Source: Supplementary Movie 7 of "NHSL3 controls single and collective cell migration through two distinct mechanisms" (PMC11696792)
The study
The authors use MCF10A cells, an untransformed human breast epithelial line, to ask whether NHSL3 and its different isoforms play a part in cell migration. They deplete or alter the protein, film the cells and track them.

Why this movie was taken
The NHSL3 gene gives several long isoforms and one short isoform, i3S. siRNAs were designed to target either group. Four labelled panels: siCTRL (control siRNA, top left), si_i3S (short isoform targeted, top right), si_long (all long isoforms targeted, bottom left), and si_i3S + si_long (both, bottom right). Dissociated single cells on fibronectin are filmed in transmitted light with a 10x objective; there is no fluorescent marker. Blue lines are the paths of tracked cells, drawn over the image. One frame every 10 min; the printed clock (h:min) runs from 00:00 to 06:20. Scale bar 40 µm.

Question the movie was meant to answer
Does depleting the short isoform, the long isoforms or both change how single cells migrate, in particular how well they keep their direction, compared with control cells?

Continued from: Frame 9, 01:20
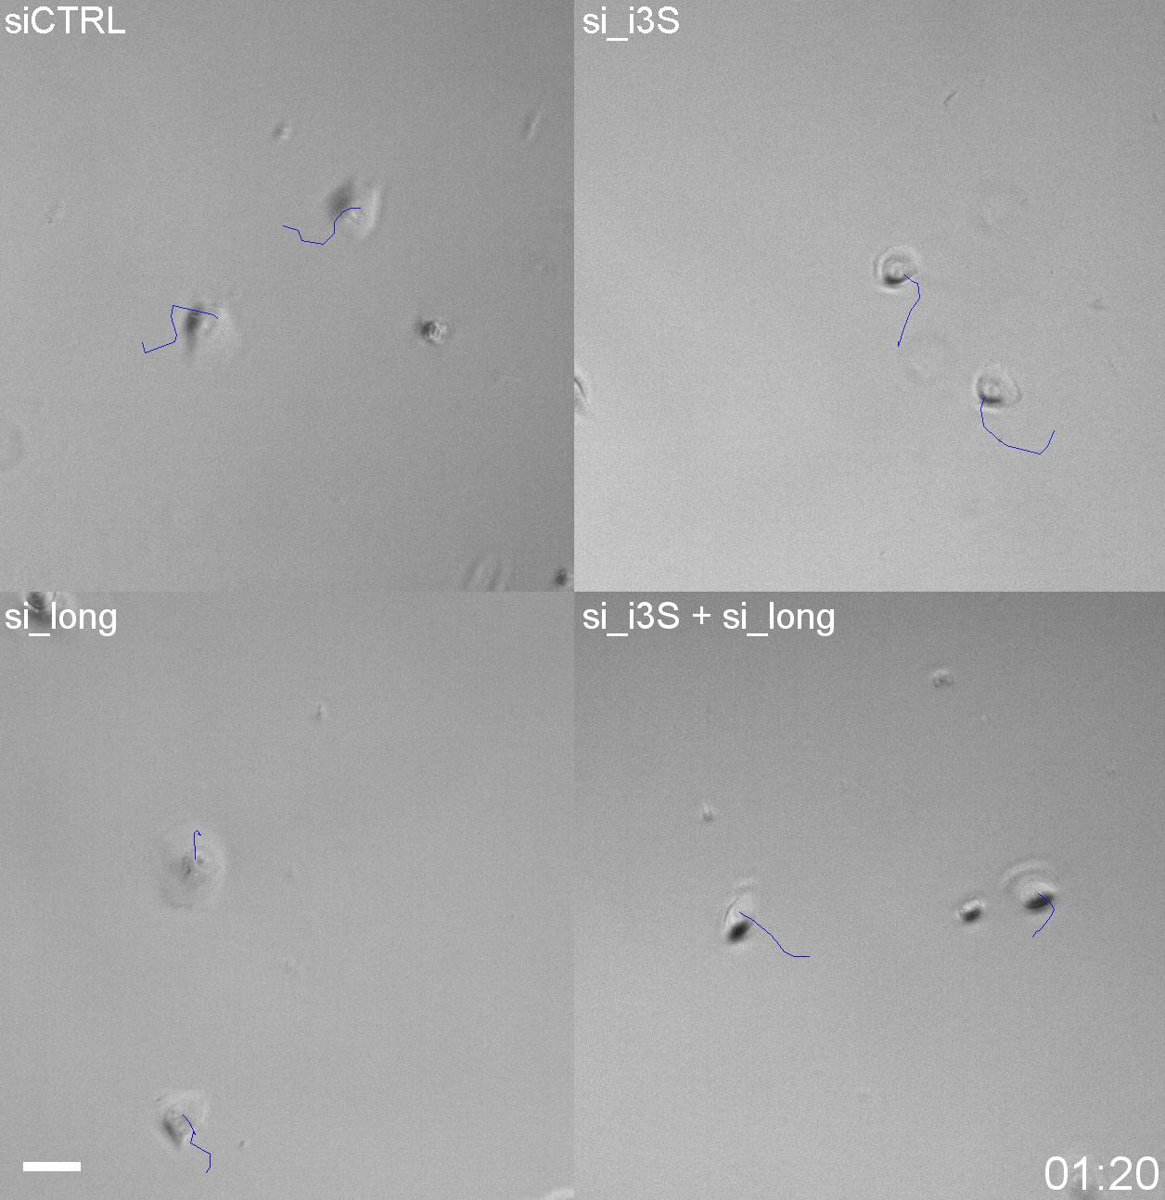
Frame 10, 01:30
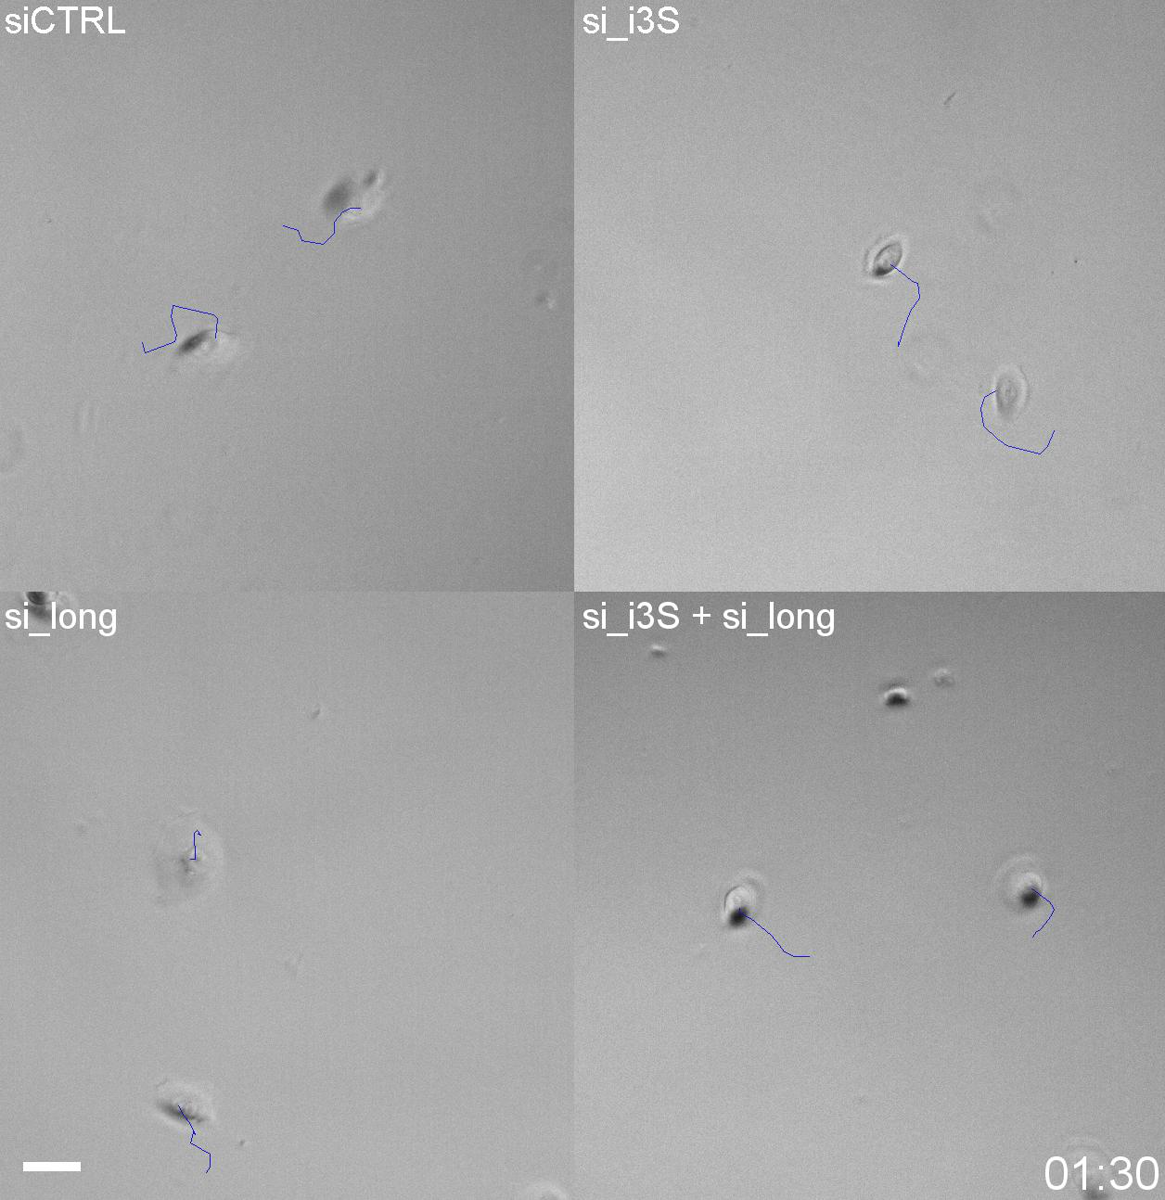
The lower i3S-targeted cell has made the turn its broadening rim suggested: its path hooks back about 12 µm toward that side as the body flattens into an oval. As in the double-targeted cell earlier, the new front formed before the body followed, probably because branched actin won there before the old rear released. Its companion elongates across its heading yet still advances about 10 µm along its veer.

The lower control cell turns sharply again, about 15 µm, as its dense ridge swings round behind the lamella. The upper control cell stalls, with a second thick region at its front edge, perhaps a ruffle or partial retraction.

The smaller si_long cell moves about 8 µm with its body broadside behind a wide front, while the flat one stays a nearly unpolarised disc. Both double-targeted cells make little track progress, with rounder rims and compact bodies.

The small bodies vanishing beside control and double-targeted cells were probably unattached.

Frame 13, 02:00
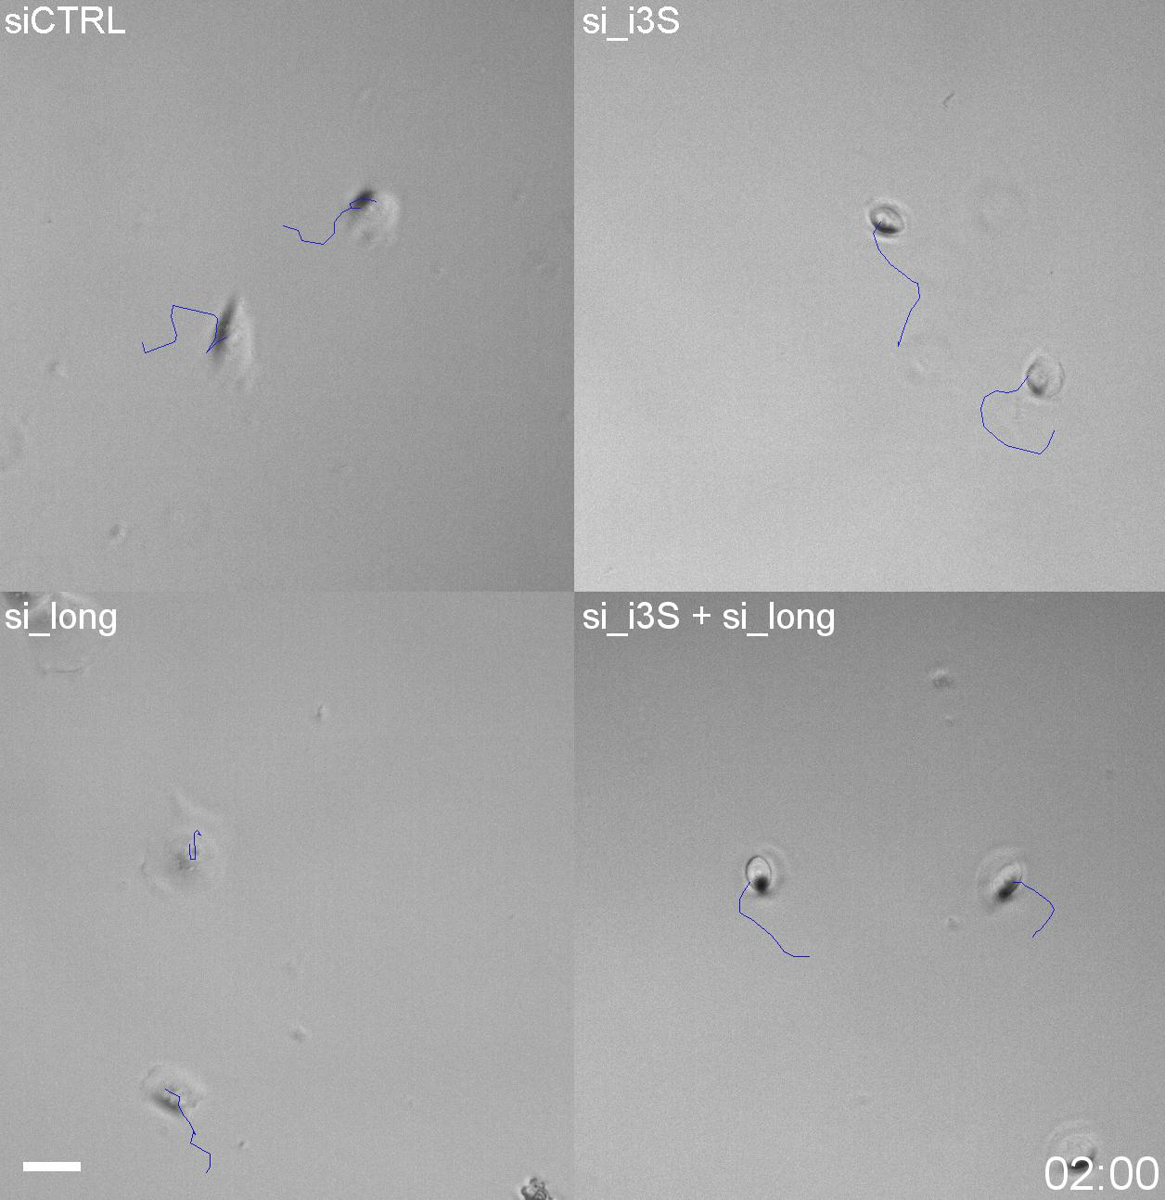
The tracked cells other than the flat si_long cell now turn protrusion into steady travel. The left double-targeted cell ends its pause by bending its path toward the side where its rim was already broadest, covering roughly 25-30 µm: it spreads broadside, then gathers into a compact oval, probably as myosin pulls the rear free. Its neighbour crawls more slowly behind its lamella.

The lower control cell carries its last turn on for about 10 µm, then doubles back on itself and covers about 20 µm, reversing that turn as it lengthens across the heading beside a wide lamella. The upper control cell loses its front thickening and fans out a new lamella, so that thickening was probably a transient ruffle.

Both i3S-targeted cells advance about 25-30 µm, the upper along a gentle bend, the lower round a wide open arc that brings it back to about 40 µm from its start.

The flat si_long cell sprouts a pointed extension but only backtracks about 10 µm, still probably without a dominant front; its companion keeps going about 20 µm.

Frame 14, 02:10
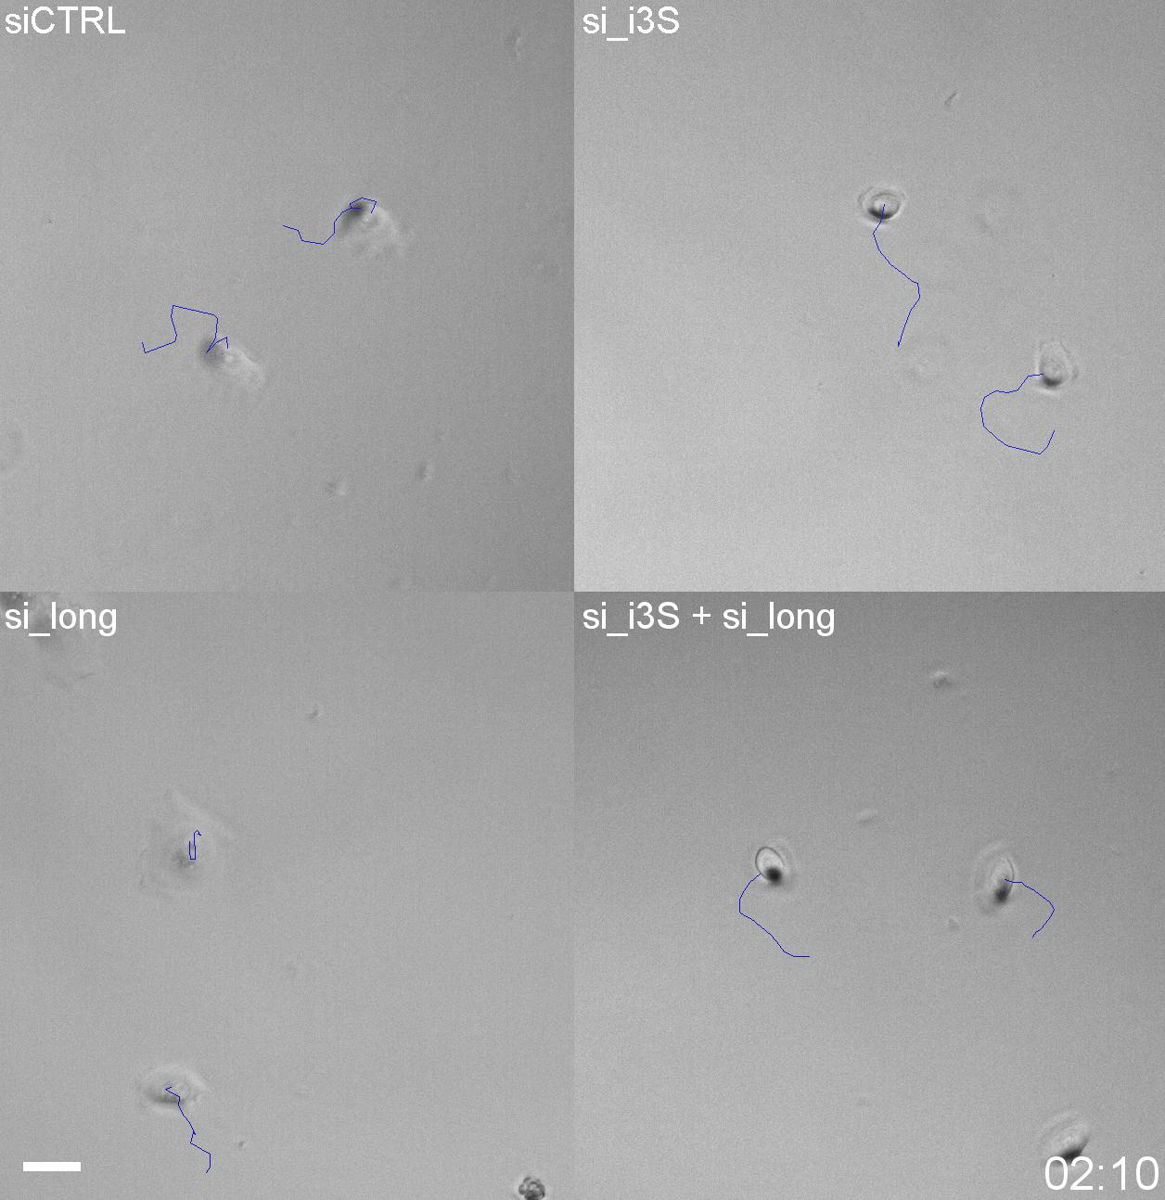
Both control cells turn toward the lamellae they had already built, repeating the order of front first, body second. The upper one bends its path sharply into the fan it opened by 02:00, stepping about 9 µm while the fan keeps spreading ahead. The lower one collapses its long ridge into a compact body behind a narrower lamella and turns about 8 µm, probably as myosin gathers the rear and one sector of the front takes over.

The upper i3S-targeted cell keeps its general heading, moving 10-15 µm broadside. The lower one's rim now points away from its origin. It lies roughly 40 µm from its start after about 120 µm of path, so its wide arc has cost it most of its displacement.

The left double-targeted cell continues its bend, while its neighbour advances less than 10 µm as its body rotates broadside behind a broad rim.

The flat si_long cell broadens its pointed extension into an angular margin without moving, so protrusion continues without net traction. Its companion flattens and nearly stalls.

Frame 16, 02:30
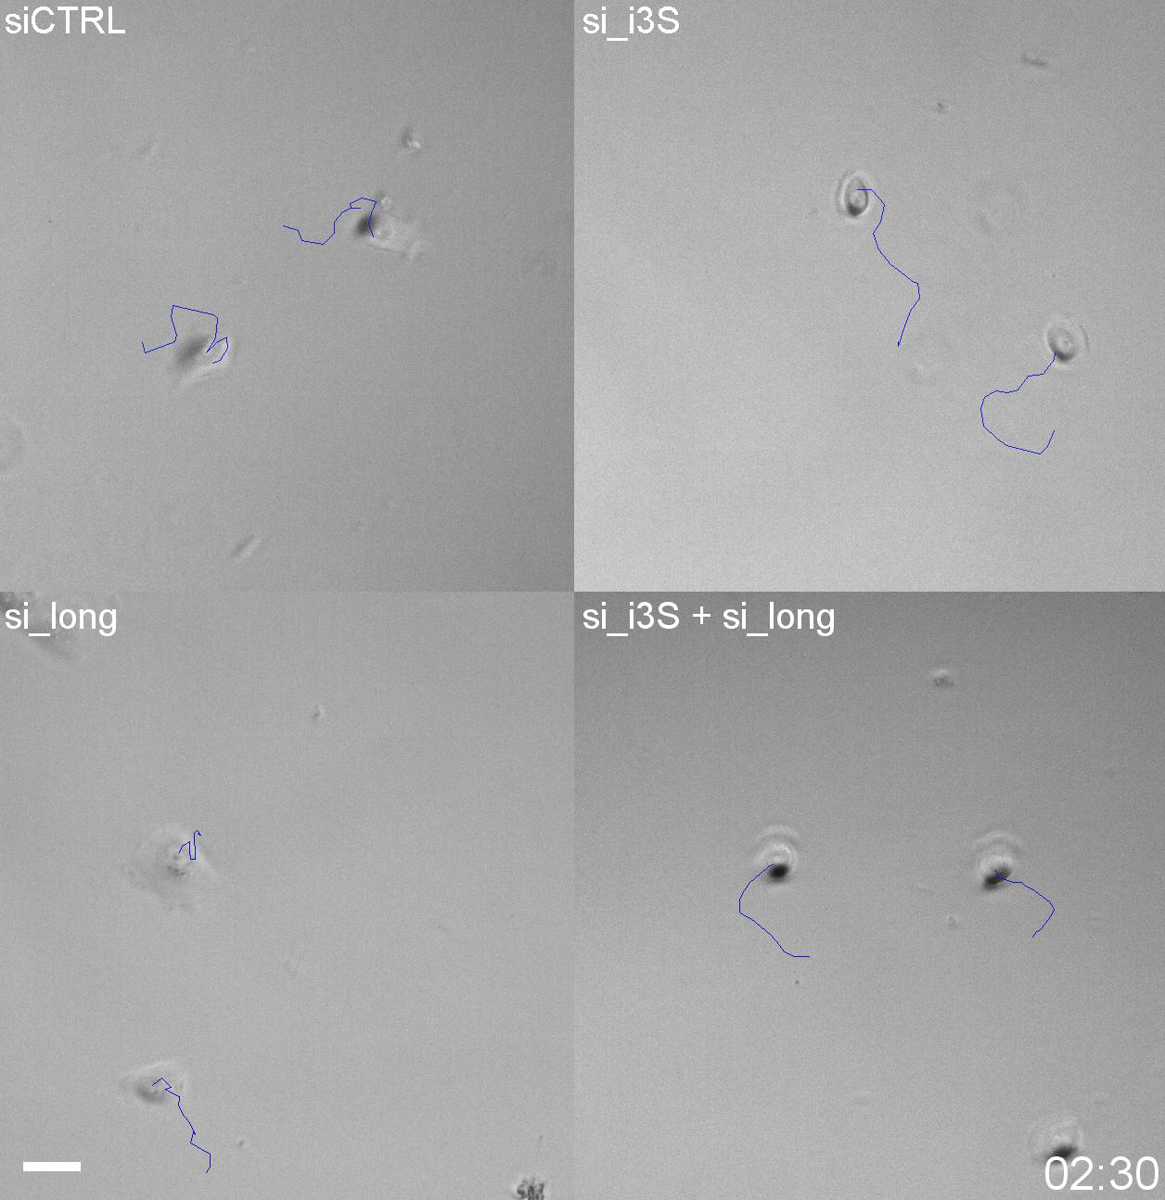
Several cells now change which edge leads, and the lower control cell shows that a built lamella can lose. Its front persists at 02:20, then withdraws by 02:30 as the body spreads into an oblique ridge and the path curls back, probably because adhesions at that front failed or contraction shifted. My "front first, body second" order is therefore not a rule. The upper control cell does follow its fan's general side, about 16 µm, as the fan narrows and turns ragged.

The upper i3S-targeted cell rotates and veers sharply, while the lower advances about 16 µm toward its rim.

The flat si_long cell withdraws its angular margin, spreads opposite and shifts roughly 10-15 µm, so one side may finally be winning. Its companion briefly condenses into a spindle, then reflattens after a zigzag.

Both double-targeted cells slow, as compact bodies beneath crescent rims. Matching arcs in all three cells there suggest focus exaggerates these apparent lamellae.

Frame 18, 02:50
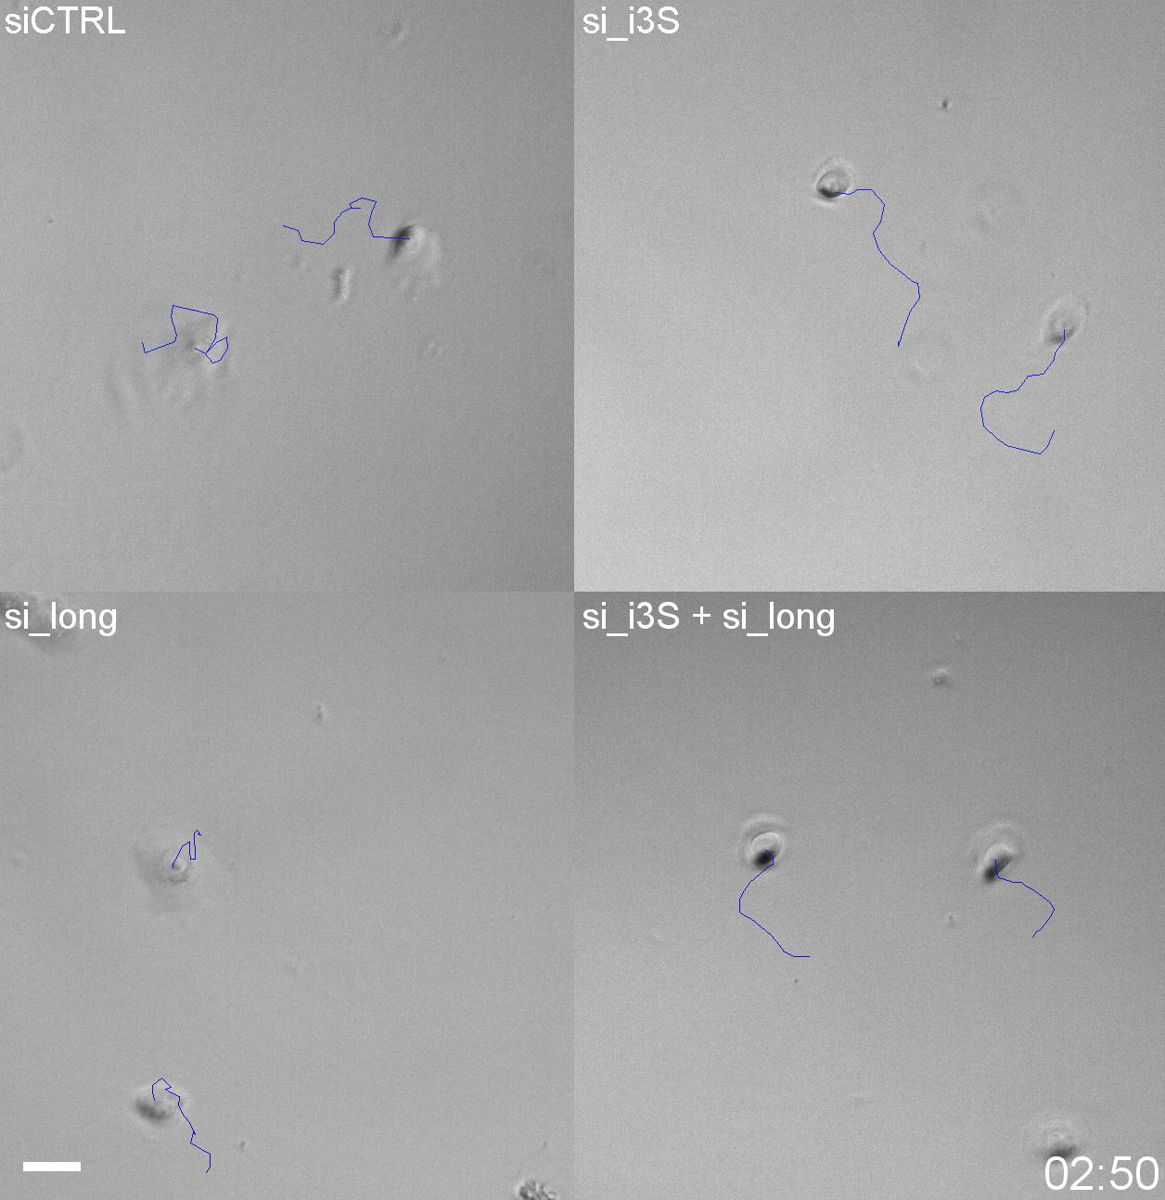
The upper control cell cashes in its ragged fan, much as the double-targeted cell did earlier: its body follows and the path turns sharply toward the fan, covering about 25 µm as thin lamella reopens ahead, probably through rear contraction and release. The lower control cell does the opposite with its mass. Its ridge flattens into a broad, streaked sheet spread mainly to one side, while the centre moves only about 15 µm and its path crosses itself, so travel is again poorly directed.

Both i3S-targeted cells advance about 15-20 µm, the upper keeping the heading of its recent veer, the lower continuing toward its rim.

The flat si_long cell takes one more step of under 10 µm the same way, then stops by 02:50 as its margin evens out, so the winning side I suggested gained little. Its companion doubles back about 10 µm and condenses.

Both double-targeted cells creep toward their rims, roughly 10 µm. Those rims sit on the side they move to, but every cell in that panel is shaded the same way, so the match supports real fronts only weakly.

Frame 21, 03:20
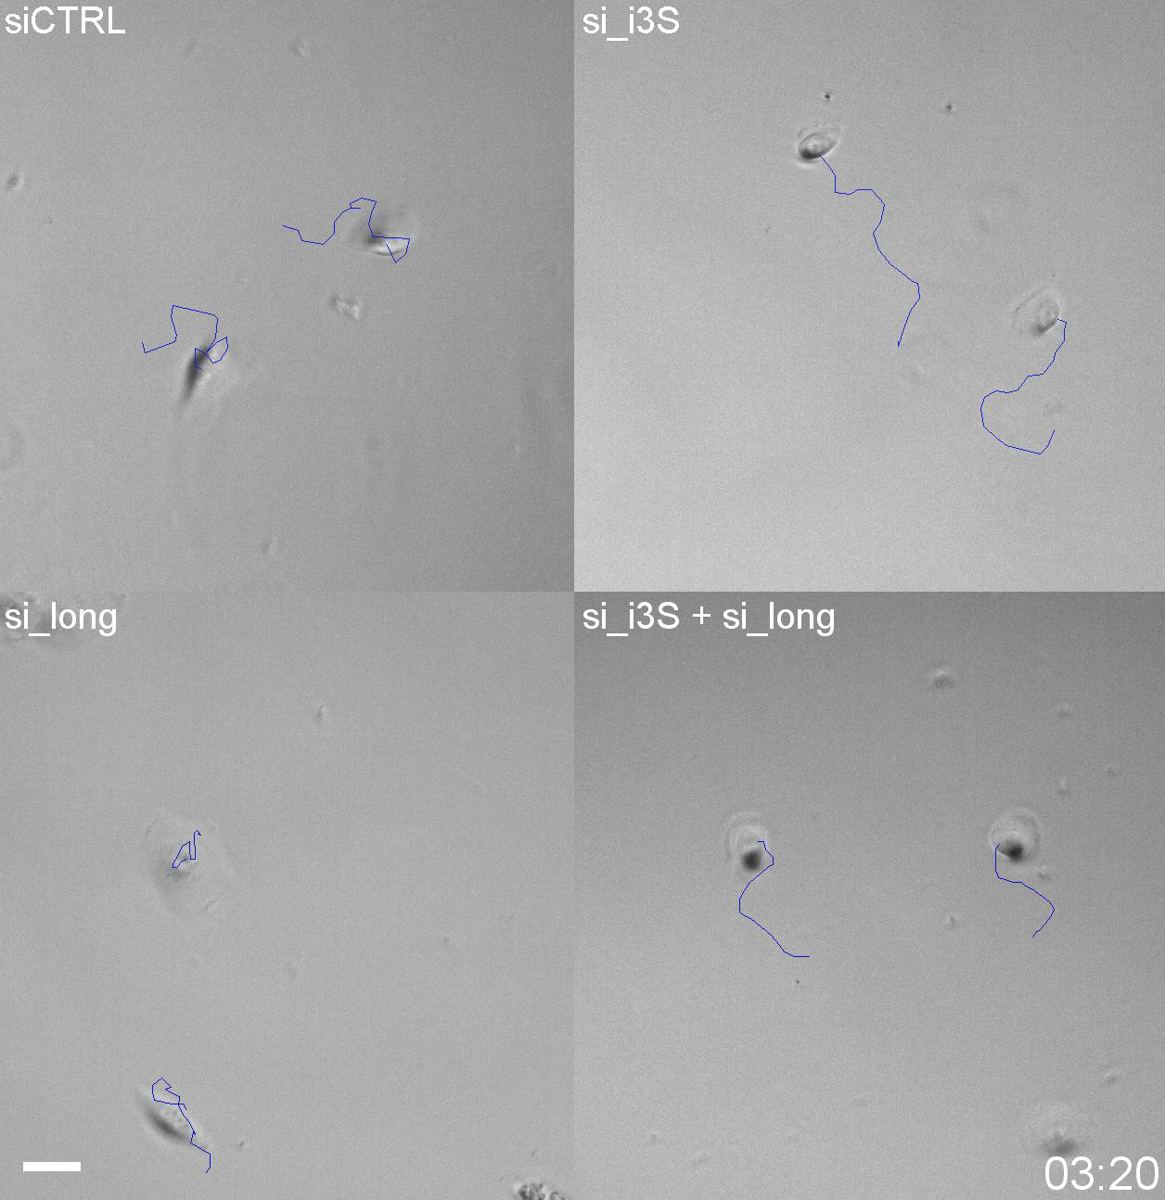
The upper control cell now abandons the front it had just followed. It hesitates, turns and then doubles back, ending roughly 15 µm behind its earlier position as an elongated body with uneven margins, probably because protrusion at the old front collapsed and a new side took over. The lower control cell gathers its broad sheet into an oblique ridge within 10 min, with thin lamella along one flank. Its path only tangles locally, so contraction reshaped it without directed travel.

The upper i3S-targeted cell covers about 25 µm, bending once, while the lower slows and turns sharply toward its rim.

In the flat si_long cell, protrusion shifts around the margin, first along one side, then as an angular lobe, before evening into a disc. It backtracks only about 10 µm, consistent with successive fronts that none sustains. Its companion, though, swings round and recrosses its path, moving about 20 µm as it stretches into a spindle.

Both double-targeted cells keep their rims and creep 10-15 µm with gentle turns. Slow, steady polarity and fast reversal thus coexist here, without isolating an isoform effect.

